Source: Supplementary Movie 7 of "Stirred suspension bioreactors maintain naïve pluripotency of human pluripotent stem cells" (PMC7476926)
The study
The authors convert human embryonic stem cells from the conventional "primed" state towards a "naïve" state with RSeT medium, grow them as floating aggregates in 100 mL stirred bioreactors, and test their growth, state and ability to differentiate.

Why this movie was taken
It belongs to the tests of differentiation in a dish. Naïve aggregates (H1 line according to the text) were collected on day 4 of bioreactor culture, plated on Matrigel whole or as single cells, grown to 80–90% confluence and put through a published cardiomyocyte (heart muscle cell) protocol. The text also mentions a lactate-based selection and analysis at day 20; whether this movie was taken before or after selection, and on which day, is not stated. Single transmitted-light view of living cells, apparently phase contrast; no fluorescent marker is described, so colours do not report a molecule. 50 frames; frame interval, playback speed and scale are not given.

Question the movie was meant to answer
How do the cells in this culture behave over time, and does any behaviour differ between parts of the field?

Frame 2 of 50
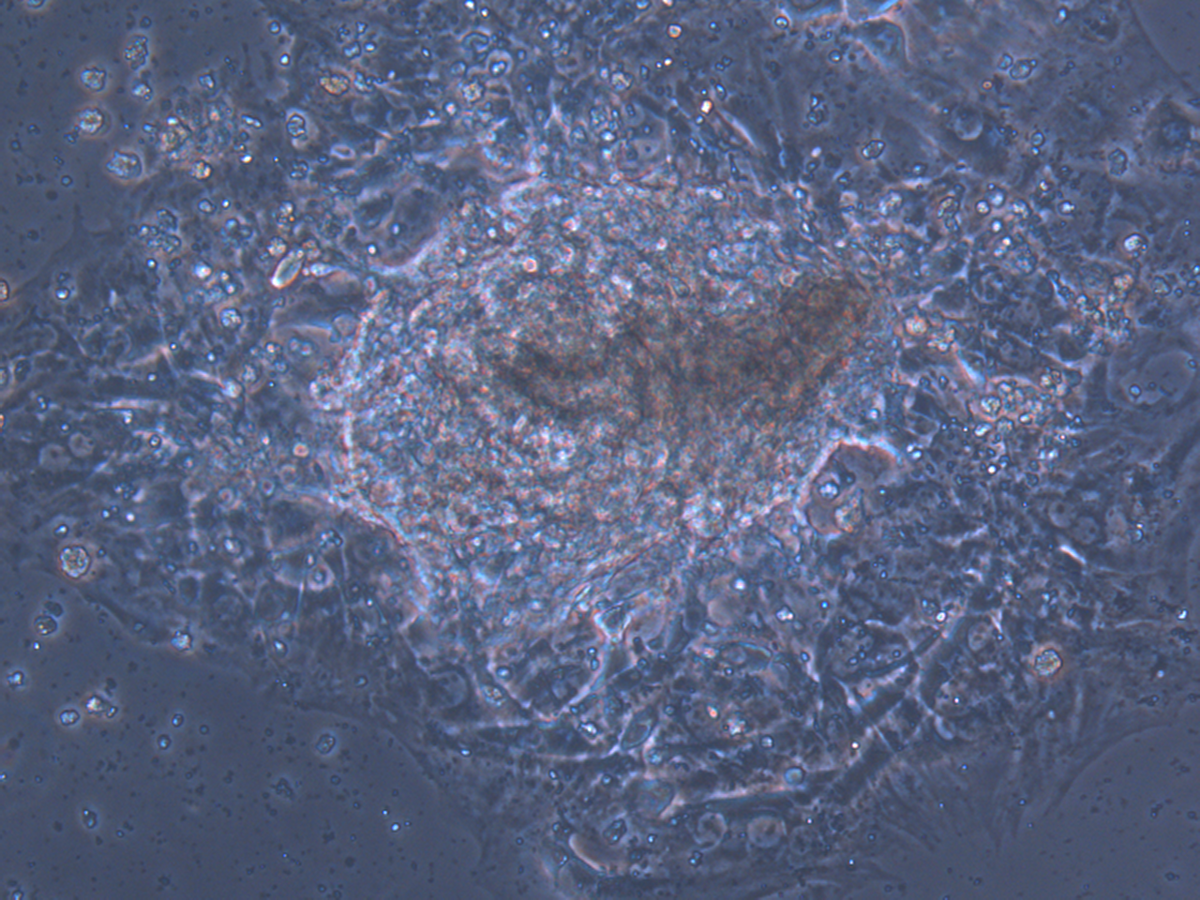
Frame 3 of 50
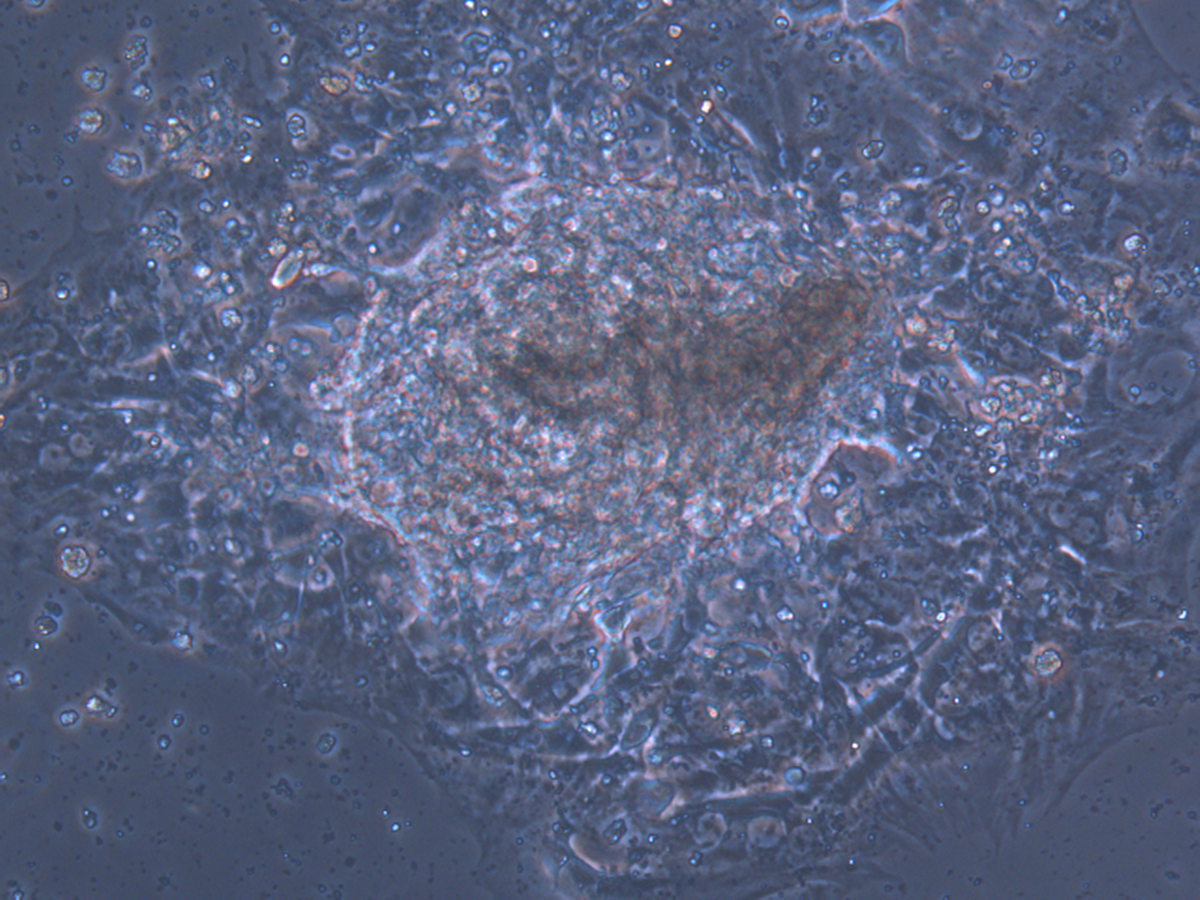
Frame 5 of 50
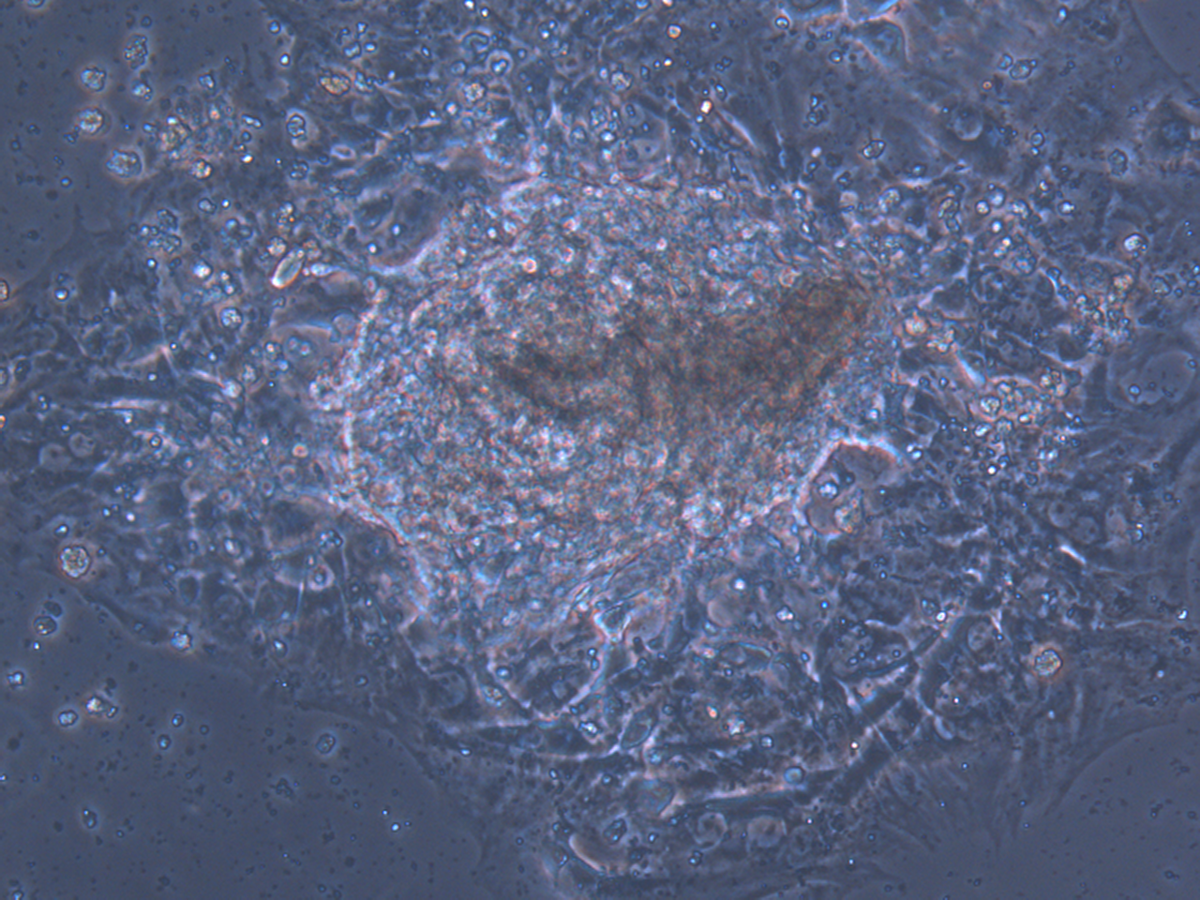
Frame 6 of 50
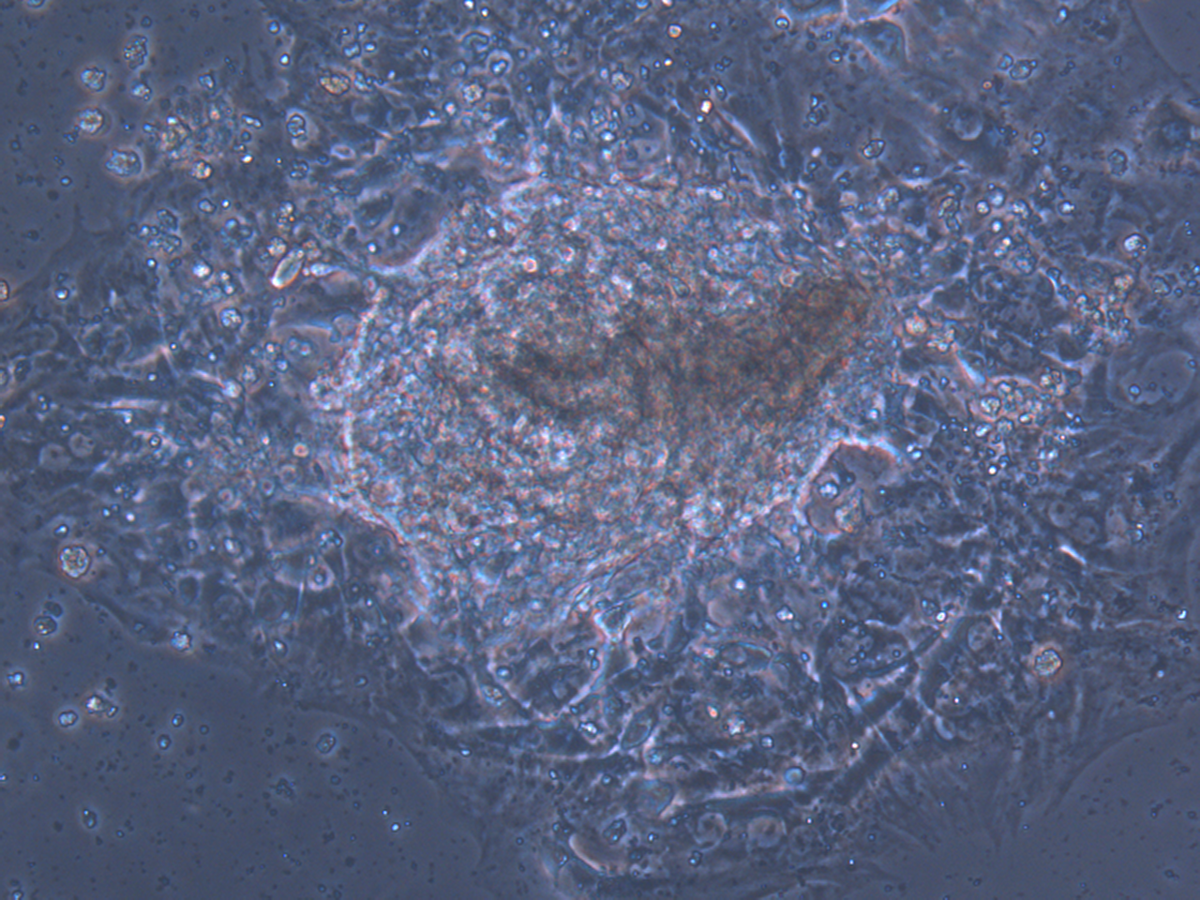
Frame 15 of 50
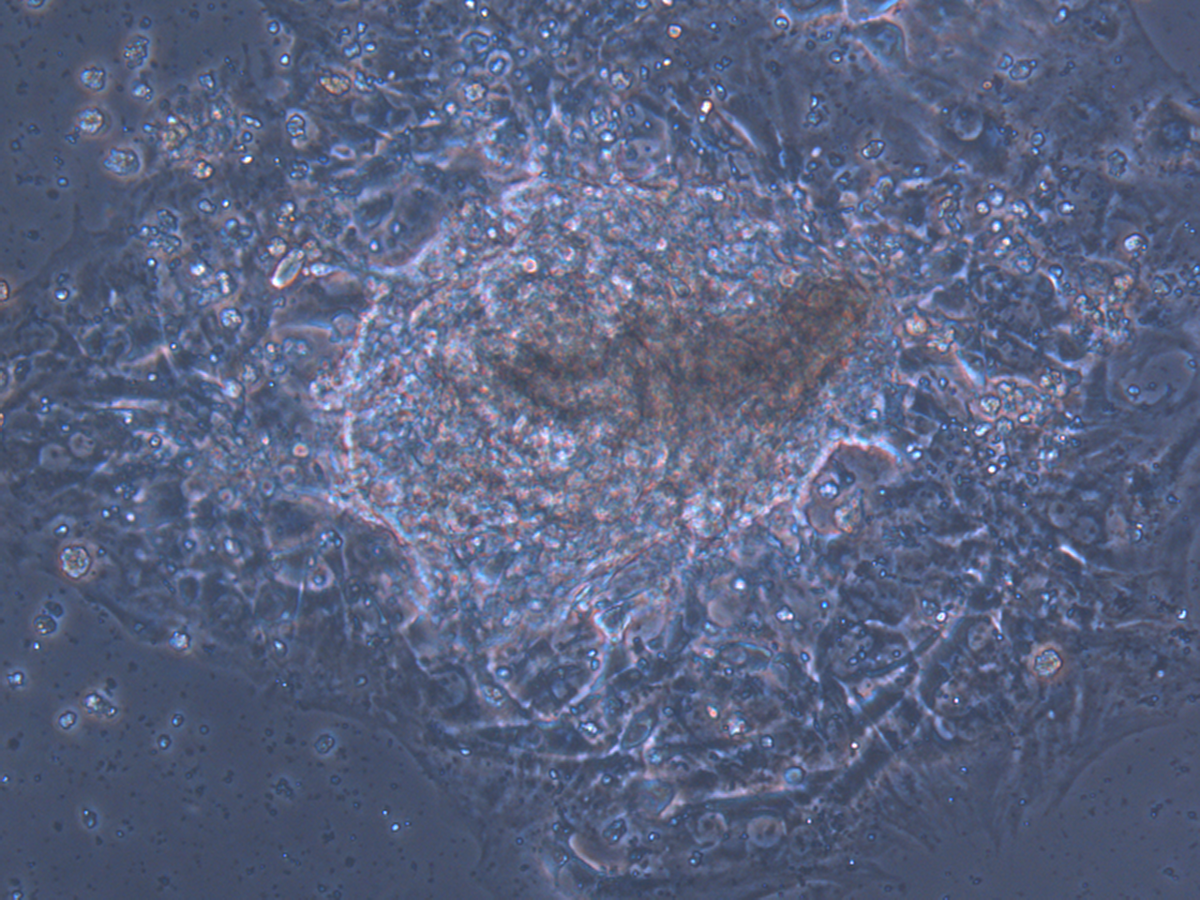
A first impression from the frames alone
The margin retracts about one cell diameter within roughly two beats, probably too fast for crawling. Seen: the bright margin ramps outward over about ten frames, then its speed drops sharply and it creeps to the end. Over the ramp it covers about 3% of the mound's width, roughly one small cell diameter judged by eye, while the mound beats twice. Known: stem-cell-derived cardiomyocytes commonly beat about once every second or few seconds, and cells usually crawl a cell diameter over many minutes. Inference: if the visible rhythm is the true rhythm, crawling is unlikely, and the fast-then-slow course resembles recoil of a prestressed, viscously damped sheet after an adhesion or tether fails. The earlier notes left crawling open without using the beat as a clock. The alternative is a long frame interval with aliased beats, so this slow movement also tests the undersampling question.

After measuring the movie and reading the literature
A granular cell clump glides, then slows
Beside a patch of beating heart cells, one small granular clump, possibly a rounded or dying cell, glides for about three heartbeats and then slows, but no tether is seen to break and several other loose bodies in the same dish also move and slow down.

Untested, because the movie gives no frame interval, scale or marker: what drives the motion, whether anything detached, and whether the cell is alive. This is one event in one movie.

The field holds a beating mound in a debris-rich sheet. The first reader saw a bright trace ramp and flatten beside the tapered end of the core and read a margin recoiling. The ramp is real but belongs to a refractile granular clump about 22 px long whose granules rearrange as it moves. The two sharp margins tracked beside it stay within about 1 px. A faint veil trails the clump; this is by eye.

The clump is already moving in frame 1, at 1.1-1.25 px/frame to frame 16, then 0.3-0.4 px/frame. In frames 5-16 it covers about 13 px during two contractions, nearer half a rounded-cell diameter than one.

Simple recoil is disfavoured. Constant speed with a break near frame 15 beats exponential relaxation, with or without creep, in five of five templates. The fit residuals are autocorrelated, so the margin is less decisive than the AIC suggests, and release before the movie is possible.

The clump is not alone. Of 18 tracked bodies, eight moved at least 4 px; the clump moved furthest and fastest. Six of the seven other movers were also faster before frame 16 than after, though less so (ratio 1.5-3.0 against 3.8). Image change in 40 other active tiles shows no slowdown. So the fast-then-slow course is strongest in the clump but may not be special to it.

The beat-clock argument partly survives. Contractions recur every 4.9 frames with very steady phase. At published variability for human embryonic stem-cell-derived clusters, simulation matches this with no skipped beat (45% of runs) and never with one or more. In a much more regular culture, one to three skipped beats remain possible. Intervals of tens of seconds, and so ordinary crawling, are unlikely. Against this, the remodelling across the field looks slow, like minutes; I cannot reconcile the two.

The plainest reading is a loosely attached, possibly dying cell retracting or being pulled; settling of loose bodies and aliased crawling are live rivals. The passages, Fig. 10 and supplements checked use the movie only to show beating. Retraction of dying cells and abrupt tail withdrawal are known. Nothing general is new; the useful by-product is that this rhythm is probably not heavily undersampled.

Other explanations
1. Recoil of a prestressed sheet (first reader), about 10%. For: fast then slow; a veil edge trails the clump; one other body at (203,272) does fit exponential plus creep better than a break (AIC -140 v -111). Against: for the clump itself exponential fits worse in 5 of 5 templates; already moving in frame 1; adjacent margins still. Release before frame 1 is not excluded.
2. Passive drift or settling of loose bodies, for example after the dish was moved, about 22%. For: 6 of 7 other movers also slow after frame 16; loose bodies abound. Against: directions differ; the round body next to the clump moves under 0.5 px during the ramp; median image change in 40 active tiles does not slow; a veil appears attached.
3. Crawling or cell-body translocation in a longer-interval movie with aliased beats, about 15%. For: widespread remodelling within 50 frames. Against: beat coherence. A ruffling front cannot be resolved.
4. Beat-driven ratchet, about 2%. For: early steps across a beat average 1.24 px/frame (n=3) against 0.96 between beats (n=8). Against: later 0.32 (n=7) against 0.35 (n=15). Too few to decide.
5. Imaging artefact, about 1%: relaxed-frame drift 0.1 px or less.

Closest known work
Nearest: PMC12528690 (opened, passages read): apoptotic adherent cells retract and leave thin membrane on the substrate, ROCK1 dependent. Same: a rounded granular body withdrawing. Differs: induced and marked apoptosis followed for tens of minutes to hours; death is not shown here. Left as new: only one unmarked instance beside beating tissue.
PMC10881163 (opened, passages read): calls mesenchymal tail retraction abrupt and often apparently passive on adhesion release. Same: abrupt withdrawal is a known class. Differs: keratinocytes and fibroblasts.
PMC6773847 (opened, passages read): beat rate variability of hESC clusters, CV 0.020 at 1.30 Hz; used for the clock only.
PMC8178324 (opened, passages read): hES cluster beat intervals 0.75-3.9 s; clock only.
PMC9299844 (abstract only): contraction of attached and detached hiPSC-cardiomyocyte monolayers; no moving clump in the abstract.

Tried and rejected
Gap-area threshold segmentation failed, not used. Background dots as an independent clock were inconclusive, most looking stuck. Stage drift rejected. A field-wide early slowdown is not rejected outright: tile image change says no, tracked movers say partly yes. Beat-ratchet test undecided, n=3 early. Searches for cell recoil kinetics returned no relevant paper.

